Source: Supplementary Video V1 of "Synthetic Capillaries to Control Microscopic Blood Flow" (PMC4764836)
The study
The authors use optical tweezers and light-polymerised hydrogel ("live cell lithography") to place living human cells one by one into a small tube inside a microfluidic device, and test how this tube behaves as a model capillary. The lumen is built from microvascular endothelial cells, with pericytes beside them and fibroblasts in the surrounding gel.

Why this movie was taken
It belongs to the perfusion tests, in which a pressure difference is applied across the tube and a 10% suspension of washed human erythrocytes in PBS is supplied. It appears to be a single-panel, greyscale confocal transmission recording without fluorescent markers, focused on the lumen along the tube axis. The paper gives frame intervals of 8–32 ms for such recordings; the interval, pressure, lumen size and scale of this file are not stated. There is no printed clock or scale bar. About half of the 1000 frames are repeats.

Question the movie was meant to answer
What do the erythrocytes do in the lumen under applied pressure, and how do their position and speed vary along and across it?

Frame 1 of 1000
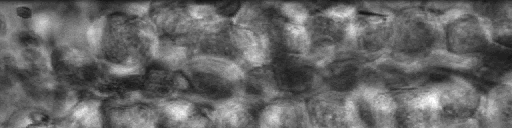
This is a capillary built cell by cell. Human microvascular endothelial cells were set around a narrow lumen, with pericytes beside them and fibroblasts in the surrounding hydrogel. Here two banks of plump, rounded cells, probably mostly endothelium, flank a darker, slightly winding channel. Without markers I cannot assign cell types, and overlapping cells blur the luminal edge.

In living capillaries, a pressure difference drives plasma and erythrocytes through lumens often no wider than the red cell. Having no nucleus, a flexible spectrin-supported membrane and spare surface area, the erythrocyte can fold or elongate to pass, usually in single file. The endothelial surface sets the local calibre, so each bulging cell can change the resistance and the gap left for fluid. The experiment asks whether erythrocytes can traverse this tube under pressure, and where they slow, deform or stick.

The lumen looks uneven but not obviously blocked. Dark, lens-shaped bodies along it could be erythrocytes, but some may be wall cells bulging inward. At one end the cell packing loosens, perhaps at the tube's mouth, where small dark bodies outside the wall may be free red cells. A single frame cannot show flow; bodies that move along the axis will identify the erythrocytes.

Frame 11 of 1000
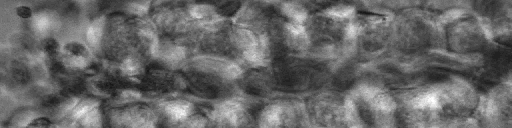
Erythrocytes are already flowing toward the tube's mouth, and probably through the lumen too, while the wall cells hold their places. Single red cells can be followed on both sides of the loosened end: one slides below the small stationary body toward the first wall cell, and a ringed one crosses the opposite lip toward the mouth. They advance roughly one cell diameter or more in each two-frame step, so the direction is inward. Inside the channel, dark patches near the mouth rearrange, and the shading of the middle and far stretches changes, which suggests passing red cells too overlapped to follow singly.

Not every dark body is flowing. The lens-shaped one under the pale arch keeps its position while its darkness varies. It is more than twice as long as the free red cells, so it is probably a bulging nucleated wall cell, with erythrocytes passing above or below it. One small body outside the wall also stays put, is about red-cell sized, and may be a stuck erythrocyte. The steady cell banks argue against stage movement as the cause.

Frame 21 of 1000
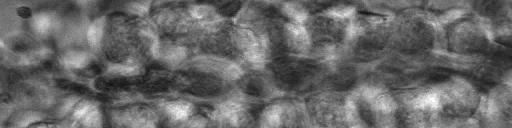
Erythrocytes are being drawn from the open fluid into this end of the tube, bunching and probably lengthening as the passage narrows. Separate small bodies outside the mouth give way to a dark cluster at the entrance. By the end, a long, slim dark body lies along the approach, with another just inside. This fits red cells lining up and stretching in converging flow, though two overlapping cells could look the same. The red-cell pattern in the approach moves inward by about one cell diameter per two-frame step, even where single cells cannot be matched.

Farther in, the oval bodies of the wider middle stretch blur and clear again in nearly the same places. Each is about twice the width of a red cell, so they are probably fixed bodies veiled by passing traffic rather than successive erythrocytes. The lens-shaped body under the arch again fades and darkens in place, still consistent with traffic across a fixed cell. The walls show no clear widening, so the erythrocytes, not the endothelium, appear to be doing the deforming.

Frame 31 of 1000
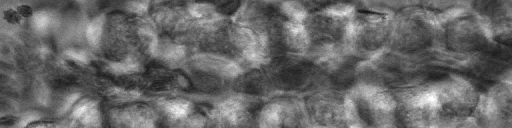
Erythrocytes keep passing through the mouth without blocking it. The long, slim body seen there earlier is gone within two frames, and dark bodies then appear beside the mouth, in the approach and finally at the entrance. These may be different cells, but the red-cell pattern in the approach as a whole again moves inward, a little more than one cell diameter per two-frame step. In the wider middle stretch, two dark ovals merge into one long patch and separate again, probably as red cells pass over or under them.

Just inside the mouth, a rounded edge with a pale crescent shows, vanishes and returns in the same place. It is probably part of a fixed wall cell or a lodged cell, intermittently masked by traffic, although successive red cells slowing at one narrow point could look similar.

Outside the wall, a second small body arrives beside the stationary one, perhaps sticking to it or to the surface there. Its knobbly outline suggests a crenated erythrocyte; washed red cells in protein-free saline often crenate.

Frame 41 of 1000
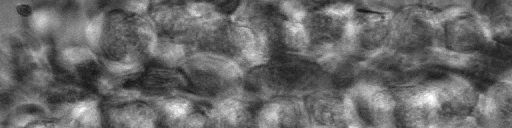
Erythrocytes are flowing into the tube, and one can now be followed almost to the entrance. The knobbly cell I thought might be sticking outside the wall did not: within two frames it slipped past its stationary neighbour toward the tube. It then crosses the open fluid to the shoulder of the first wall cell, covering about half as far again in its third two-frame step as in its first, as expected where flow converges. A second textured cell appears near the opposite lip and is soon gone. A narrow, bent strand then extends from the lip into the approach, probably the knobbly cell, or two in line, being squeezed around the shoulder. By the end the strand has gone, so entry appears intermittent rather than blocked.

Just inside, the rounded edge keeps its place throughout, which favours a fixed wall cell or lodged cell, with passing erythrocytes changing its shading. In the wider middle stretch, dark patches end as one long, arched body, probably red cells overlapping the fixed ovals. The walls hold their shape.

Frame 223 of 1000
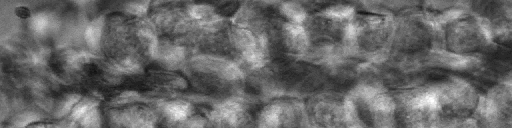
The tube is still passing erythrocytes, with no sign of clogging or remodelling. Both wall banks keep their outline, so the endothelium has not visibly yielded to pressure. The small body stuck outside the wall remains, but no lasting crowd has built up around it.

One red cell enters beside that stuck body, drifts inward by more than one cell diameter per two-frame step, reaches the shoulder of the first wall cell as a pale-rimmed ring, perhaps a disc seen nearly face-on, and then merges with the traffic at the mouth. It can be followed because it travels alone and near focus. Cells nearer the axis overlap, but their pattern moves inward no faster, about 14 pixels per step against 17 beside the wall, so I see no slow layer at the side of the approach. At the mouth the pattern advances only about half as far, probably because red cells queue there; fast cells hidden in the crowd could be missed. The mouth fills with dark clusters and partly clears again, so entry remains uneven.

The rounded edge inside the mouth persists, strengthening the case for a fixed cell. Beyond the pale arch, a round body and two dark ovals recur in nearly the same places, as fixed bodies would.

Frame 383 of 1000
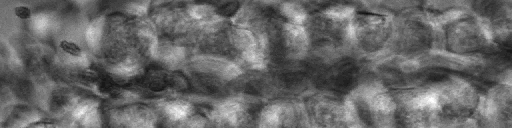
A red cell has probably lodged just inside the mouth, and perfusion continues more slowly around it. Over frames 315–321 a dark, rounded body moves in from the entrance, onto a place where I saw only elongated shading before. It edges a little deeper by about frame 343, comes to rest just upstream of the persistent pale edge, and stays while neighbouring traffic changes. It is about the size of the free red cells and much smaller than the wall cells. The wall around it stays in focus, so a caught erythrocyte fits better than part of the wall shifting into view. From about the same time, red cells beside the wall in the approach advance about 11 pixels per two-frame step instead of 17, with a smaller drop on the axis. The lodged cell may have raised the tube's resistance, but the applied pressure is not recorded, so a fall in pressure could also explain it. Dark clusters still gather and thin out, so the tube has not clogged.

A crenated erythrocyte passes the stuck cell, turning from broad to narrow and tilting as it goes, probably tumbling in shear. It covers nearly twice the distance per step as it nears the first wall cell, as expected where flow converges. The wall banks hold their outline.

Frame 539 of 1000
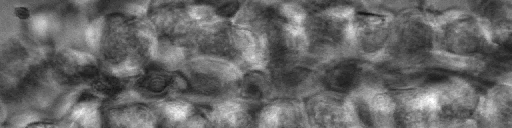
The tube now carries slower erythrocyte traffic around at least one long-standing obstacle. The round, dark-rimmed body just inside the mouth keeps its place, as expected of a lodged red cell, and the approach flow stays at the reduced rate seen since it arrived, about two-thirds of a red-cell diameter per two-frame step. Its outline is mostly round, but ends lens-shaped with pointed tips. The body may be stretching in the flow, though another red cell crossing above or below it could look the same.

Beyond the pale arch, a dark patch against the lower wall gains a sharp, rounded rim at about frame 477 and keeps its place. It is about red-cell sized. It may be the round body I noted earlier, previously out of focus or masked by traffic, or a newly caught erythrocyte. The oval farther in fades and returns at one spot, so passing cells may be veiling a fixed body there too.

Upstream, a ring-shaped red cell, probably face-on, appears beside the first wall cell and is gone five frames later. Clusters still form and disperse at the entrance, and the wall banks hold their outline.

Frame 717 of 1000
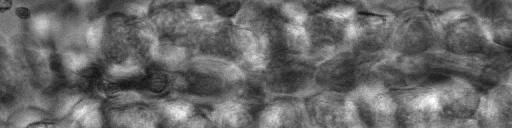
The tube is still perfused, and red cells follow much the same converging route into it as before. Another off-axis erythrocyte slips past the stuck cell and advances steadily toward the first wall cell, by about two-thirds of a cell diameter per two-frame step at first and nearly a full diameter as it gets there. On much the same route before the round body lodged, cells covered more than a diameter per step, so the approach remains slower. Nearer the mouth, elongated dark bodies come and go on one short curved path. This recurrence fits steady, viscosity-dominated flow, where cells released from similar places follow similar streamlines.

The rounded body just inside the mouth keeps its place and again looks round. Its earlier pointed shape was therefore either reversible stretching or, more likely, overlap with a passing cell. The smaller body beyond the pale arch shows a rim for most of this stretch, then blurs into a dark patch near the end. It may have shifted out of focus, been veiled by traffic or come loose.

The wall banks keep their layout. One far wall cell gains a sharper domed outline from about frame 620–630 and keeps it. Other wall cells stay unchanged, so a focus change of the whole field is unlikely; the cell itself may have shifted or changed shape slightly.

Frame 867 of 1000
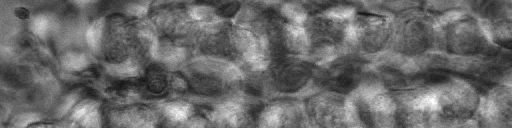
The tube has passed through its longest crowding so far without plugging. Over about frames 751–767 dark, overlapping red cells fill the channel from the first wall cell to the rounded body and partly hide it; by about frame 775 they break up, and the body is clear again at the same place. Its probable lodged cell has therefore neither washed out nor seeded a lasting plug. Later a dark, curved band, probably several overlapping erythrocytes, bends around the first wall cell, and dark material reaches the rounded body, then breaks into thin strands. That order fits cells funnelling in and stretching, though individual cells cannot be matched. In other work, red cell aggregation depends on plasma proteins such as fibrinogen; these cells are washed, which may help the crowds disperse.

The rounded body keeps its round rim and its pale neighbour, so any gap for flow probably lies beside, above or below it. Beyond the pale arch, the smaller round body is visible again at its old site, making my suggestion that it came loose less likely, though a passing cell could look similar. The middle ovals still fade and return in place. The wall banks and the stuck cell outside hold their positions, with no visible sign of endothelial yielding.

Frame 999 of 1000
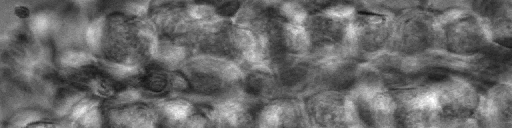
The capillary ends the movie still perfused, with red cells squeezing past its probable lodged cell. Entry remains uneven: dark material stretches from the first wall cell's shoulder to the rounded body, thins, and gathers again. In the last frame a textured, ringed body comes into focus just upstream of it. This is probably an erythrocyte turning in the crowded mouth, but one frame cannot show whether it will catch.

Farther in, the lens-shaped body under the arch darkens sharply along its lower side, and five frames later a dark streak lies just downstream. That fits a red cell slipping between the bulge and the lower wall, where the strip of changing shading is only about one red cell wide. Beyond it, in the wider middle stretch, shading moves away from the mouth by very roughly two red-cell diameters per two-frame step, with no sign of backward motion. The inward flow therefore continues through the lumen, probably two to three times faster than in the open approach, as expected in a narrower passage. The smaller round body is again clear at its old site, so it probably never came loose.

The wall banks hold their layout. Traffic thus appears shaped by fixed bulges and caught cells.

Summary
Pressure-driven flow carries flexible erythrocytes into a narrow lumen whose calibre is set by bulging wall cells. Red cells move inward from the first frames, and by frames 31–37 one can be followed speeding up as it nears the first wall cell. They crowd, and probably lengthen, at the mouth, then pass a strip about one red cell wide beside a bulging wall cell. Over frames 315–321 a red-cell-sized body, probably an erythrocyte, moves in and comes to rest just inside the mouth, where it stays to frame 999. From about the same time, cells on one side of the approach advance about a third less per two-frame step (17 to 11 pixels), with a smaller fall on the axis. The mouth still fills and clears, with longer dark spells near frames 50, 215 and 760 but no lasting plug. The wall banks keep their layout, so the changing traffic reflects red cells rather than visible endothelial remodelling. The frame interval is unknown and frames repeat in pairs or nearly so, so I cannot convert these times to seconds.

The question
The movie answers this partly. Along the tube, red cells approach at about one cell diameter per two-frame step early on and two-thirds of a diameter later. The visible crowd at the mouth advances only about half as far as the early approach, though faster cells hidden in it could be missed. Inside the lumen, overlapping shading moves away from the mouth by very roughly two diameters per step, so flow is inward throughout and probably faster in the narrow tube. If each distinct image took 8–32 ms and a red cell is about 8 µm across, the early approach would be roughly 0.2–1 mm/s. Across the approach, cells beside the wall bank move at least as fast as those near the axis (17 against 14 pixels early), so no slow side layer is seen. Inside the tube, overlap prevents a profile across the lumen. One cell stays stuck outside the wall throughout.

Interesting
The arrival of the lodged body coincides with slower approach flow. A caught cell would raise resistance; in other work, each red cell occupying a narrow vessel adds to its resistance (PMC5747476). I am confident of the arrival and the slowing, but not of the cause, since the pressure was not recorded and the axial flow may have been falling already. Logging the pressure, or dislodging the cell with the optical tweezers and watching for recovery, would test it.

Some erythrocytes look knobbly (frames 31, 377, 721), probably crenated in protein-free saline. Crenated cells can be less deformable than discs, though this depends on the stage (PMC9132841), so the tube might seem harder to pass than it would with blood. I am moderately sure of the shape, but its effect on flow is a guess. Adding albumin and comparing cell shape and transit would test it.

The wall cells stay plump rather than flattened like mature capillary endothelium. They may still be poorly spread, leaving bulges that raise resistance and trap cells. The roundness is clear, but the cause is not. Imaging VE-cadherin and actin over days of perfusion, alongside measured resistance, would test this.

